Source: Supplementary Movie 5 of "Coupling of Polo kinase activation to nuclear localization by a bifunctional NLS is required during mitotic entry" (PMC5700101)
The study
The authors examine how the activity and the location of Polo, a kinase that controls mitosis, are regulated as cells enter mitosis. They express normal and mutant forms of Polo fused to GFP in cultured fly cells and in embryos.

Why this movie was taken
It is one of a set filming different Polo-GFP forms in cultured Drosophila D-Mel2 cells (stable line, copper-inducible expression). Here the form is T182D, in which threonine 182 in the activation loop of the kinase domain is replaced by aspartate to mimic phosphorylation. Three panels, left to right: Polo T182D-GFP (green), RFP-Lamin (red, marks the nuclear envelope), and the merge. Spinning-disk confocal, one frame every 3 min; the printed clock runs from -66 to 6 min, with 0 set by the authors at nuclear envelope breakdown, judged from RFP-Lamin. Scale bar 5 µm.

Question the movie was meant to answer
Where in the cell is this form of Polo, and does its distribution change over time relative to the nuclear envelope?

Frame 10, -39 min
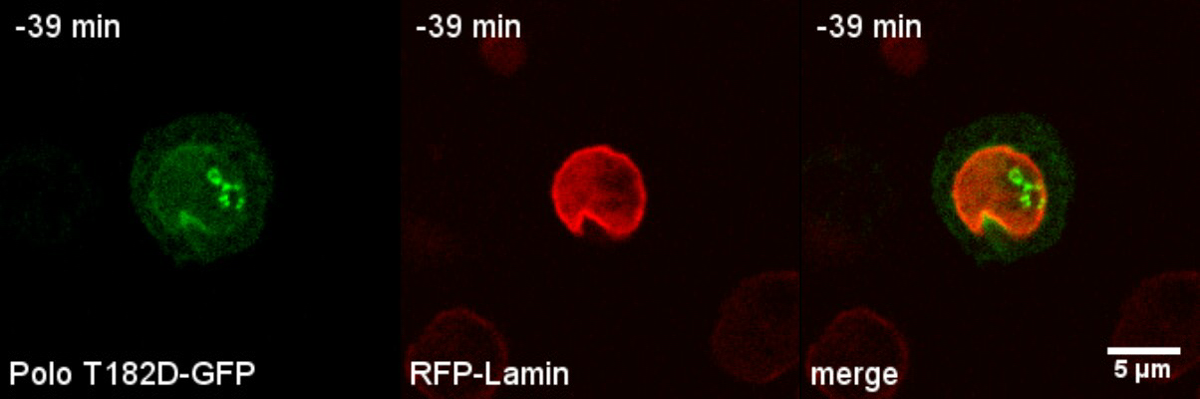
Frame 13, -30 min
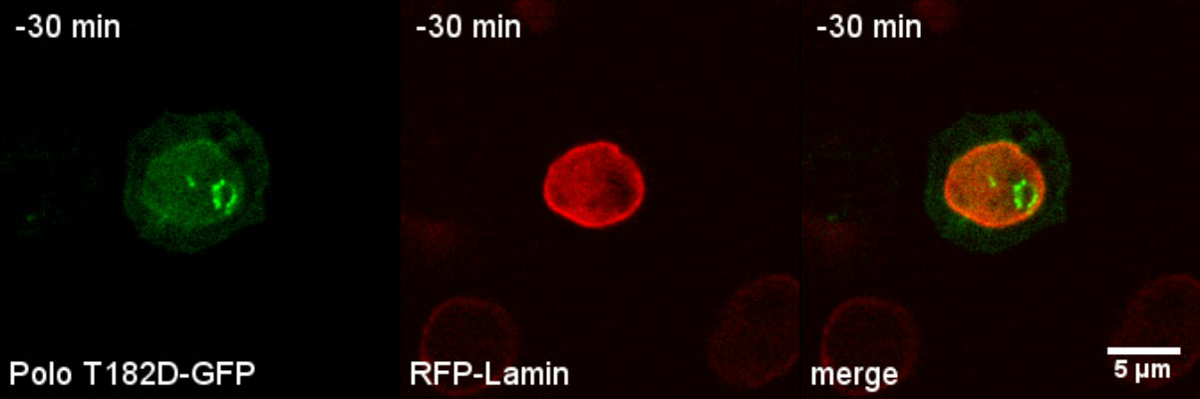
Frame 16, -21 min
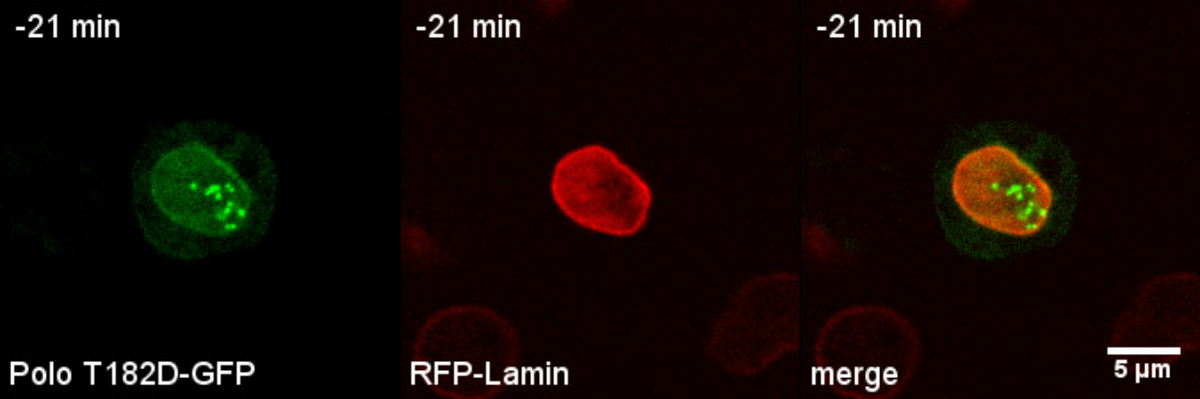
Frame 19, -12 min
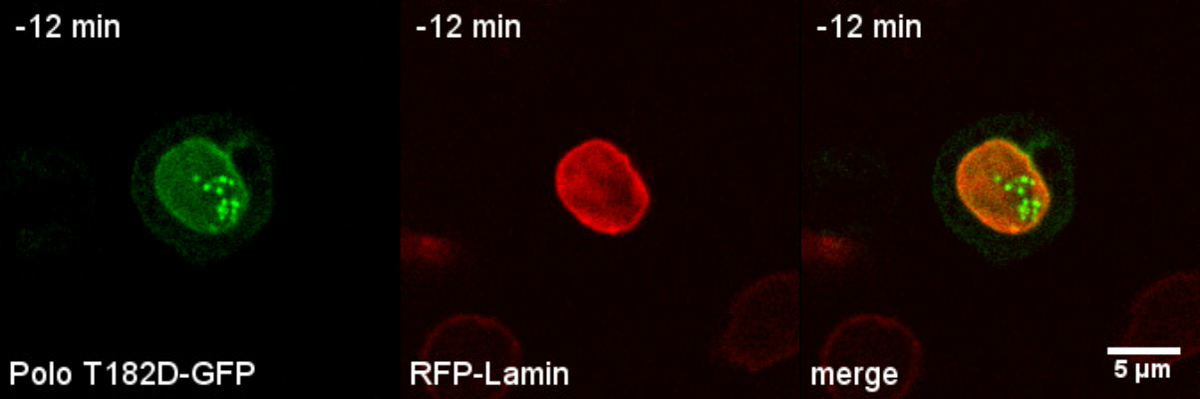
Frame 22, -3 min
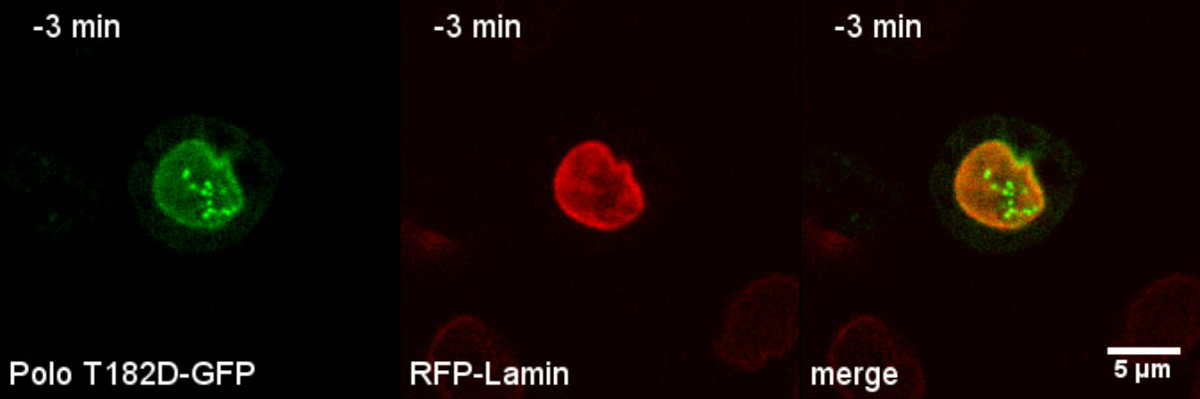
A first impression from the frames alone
About 45 minutes of nuclear, phosphomimetic Polo does not trigger prompt envelope breakdown. Frames: nuclear Polo exceeds cytoplasmic Polo by -45 min and keeps rising to about fivefold, yet RFP-Lamin stays continuous and the first leak is seen at -3 min. Inference: nuclear Polo in this form is not sufficient for rapid breakdown in this cell. Either another input is limiting, or T182D is weaker in cells than in vitro, or having Polo in the nucleus early removes a cytoplasmic pool needed for entry, since cytoplasmic signal falls over the same period. The depletion idea would make mislocalisation itself a brake on entry. Because the clock is set to breakdown, early import and late breakdown are not separable here.

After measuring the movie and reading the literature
Early nuclear Polo long precedes nuclear envelope breakdown
In the one fly cell filmed, an always-on form of the cell-division enzyme Polo enters the nucleus about 45 minutes before the nuclear envelope opens; the paper already plots this long lead for many cells, and an equivalent human enzyme was already reported not to speed up entry into division.

Polo helps start mitosis by activating Cdc25 and, through it, Cdk1. The first reader saw a phosphomimetic Polo sit in the nucleus for about 45 minutes while the envelope held, and asked whether nuclear Polo is insufficient for breakdown, or even a brake. The decisive test, a G2 clock independent of breakdown, cannot be run on these movies, so the cause is untested here.

What is seen, in one cell of one: median nuclear GFP passes cytoplasmic GFP at -45 min in nine of nine mask settings, then climbs to about 5.6-fold by -3 to 0 min. The early excess is modest, 19-29% by median at -45 min, with twofold at -39 and fivefold only late. Lamin in the cytoplasm stays at background until a clear leak at -3 min (9.5 SD), and the same measure detects the leak in the wild-type cell. Wild-type Polo reaches parity only at -6 min; T182A stays outside until 0. Cytoplasmic GFP falls by 63% while nuclear GFP more than doubles, mainly redistribution.

The paper already contains this. Figure 1b is this cell and Figure 1c,d plot the lead over ten cells. Supplementary Fig. 4b gives forty cells with a T182D median near -33 min, so the filmed cell is on the early side. Two more T182D cells begin at -48 and -45 min.

Interpretation: 'not sufficient for rapid breakdown' is fair for this cell and consistent with the authors' averages. The simplest account is import advanced on a nearly normal timetable, with Cdk1 limiting; this is inference. The lead requires the NLS, persists with Aurora B inhibited and does not require T182D's own kinase activity. T182D gives no significant prophase-to-anaphase delay, but that clock starts too late to detect a G2 shift. Against simple weakness, overexpressed T182D activates Cdc25 and lowers Cdk1 pY15; that would predict earlier entry, which was not measured. The nearest outside result is human: inducing PLK1 T210D did not alter the rate of mitotic entry. Sustained PLK1 activation without B cyclins does not complete breakdown.

The depletion idea has little support. GFP does not report untagged Polo, present without RNAi in the paper's lines, and wild-type cytoplasmic Polo falls too. In its favour, constitutively nuclear NLS-Polo cells never entered mitosis, and the authors already say high nuclear Polo interferes with the cycle.

Verdict: real, already plotted in the source paper, with a conclusion close to published human work. What remains new is an untested brake mechanism. Timing T182D and wild-type cells from S-phase end would settle it.

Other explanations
1. Depletion/brake: early nuclear Polo removes a cytoplasmic pool needed for entry and delays breakdown. FOR: cytoplasmic GFP falls 63%; NLS-Polo cells 'never entered mitosis'; human Plk1 tethered to chromatin is not phosphorylated at T210 and does not rescue checkpoint recovery. AGAINST: untagged endogenous Polo is present without RNAi in the paper's H2A-RFP lines (blot) and GFP does not report it; WT cytoplasmic Polo-GFP also falls, 21.6 to 16.6; T182D with endogenous Polo depleted has no significant delay from prophase on, though that does not cover G2. About 12% for any brake, 7% for the depletion version.
2. T182D is weak in cells. FOR: authors say it may mimic phosphorylation imperfectly, as human T210D does. AGAINST: Cdc25 shift, phosphatase activity and low pY15. About 10%; not exclusive of the main reading.
3. Import and breakdown both early, import more so. Not excluded, since time zero is breakdown. About 6%.
4. Measurement artefact (cleft, spots, bleaching, masks): under 2%.

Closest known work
Source, PMC5700101 (opened): same protein, same cell, lead plotted; insufficiency not discussed in the parts read.
Nearest outside paper, PMC7812317 (opened, passages): PLK1 T210D induction 'did not affect the rate of mitotic entry', so T210 phosphorylation is not rate-limiting. Same conclusion for the equivalent phosphomimetic; differs in being human and in not showing nuclear import in the passages read.
PMC4462105 (opened, passages): human Plk1 activity appears first in the nucleus about 5 h before mitosis; chromatin-tethered Plk1 is not T210-phosphorylated and does not rescue recovery.
PMC11980681 (opened, passages): without B cyclins, sustained PLK1 activation without completed breakdown; different perturbation.
PMC6119860 (opened, passages): review on Polo at mitotic entry; no depletion brake seen.
PMC8755526 (opened, passages): PLK1 dimers restrain nuclear entry; opposite perturbation.
PMC12008674 (abstract only): gradual CDK1 and PLK1 rise through G2.
Left as new: only the untested idea that draining cytoplasmic Polo delays entry.

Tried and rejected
First mask with an adaptive cell threshold shrank the cell and understated late ratios; replaced by a fixed threshold. The first T182A rows of a check picked a neighbouring nucleus and are ignored, and its automated T182A values are not used; T182A is judged by eye. Bleaching rejected: GFP per cell rises slightly while cytoplasm falls. Slower lamin release after breakdown (cytoplasm/nucleus lamin 0.21 at +6 against 0.47 in the WT cell) is one cell each with different expression; not pursued.

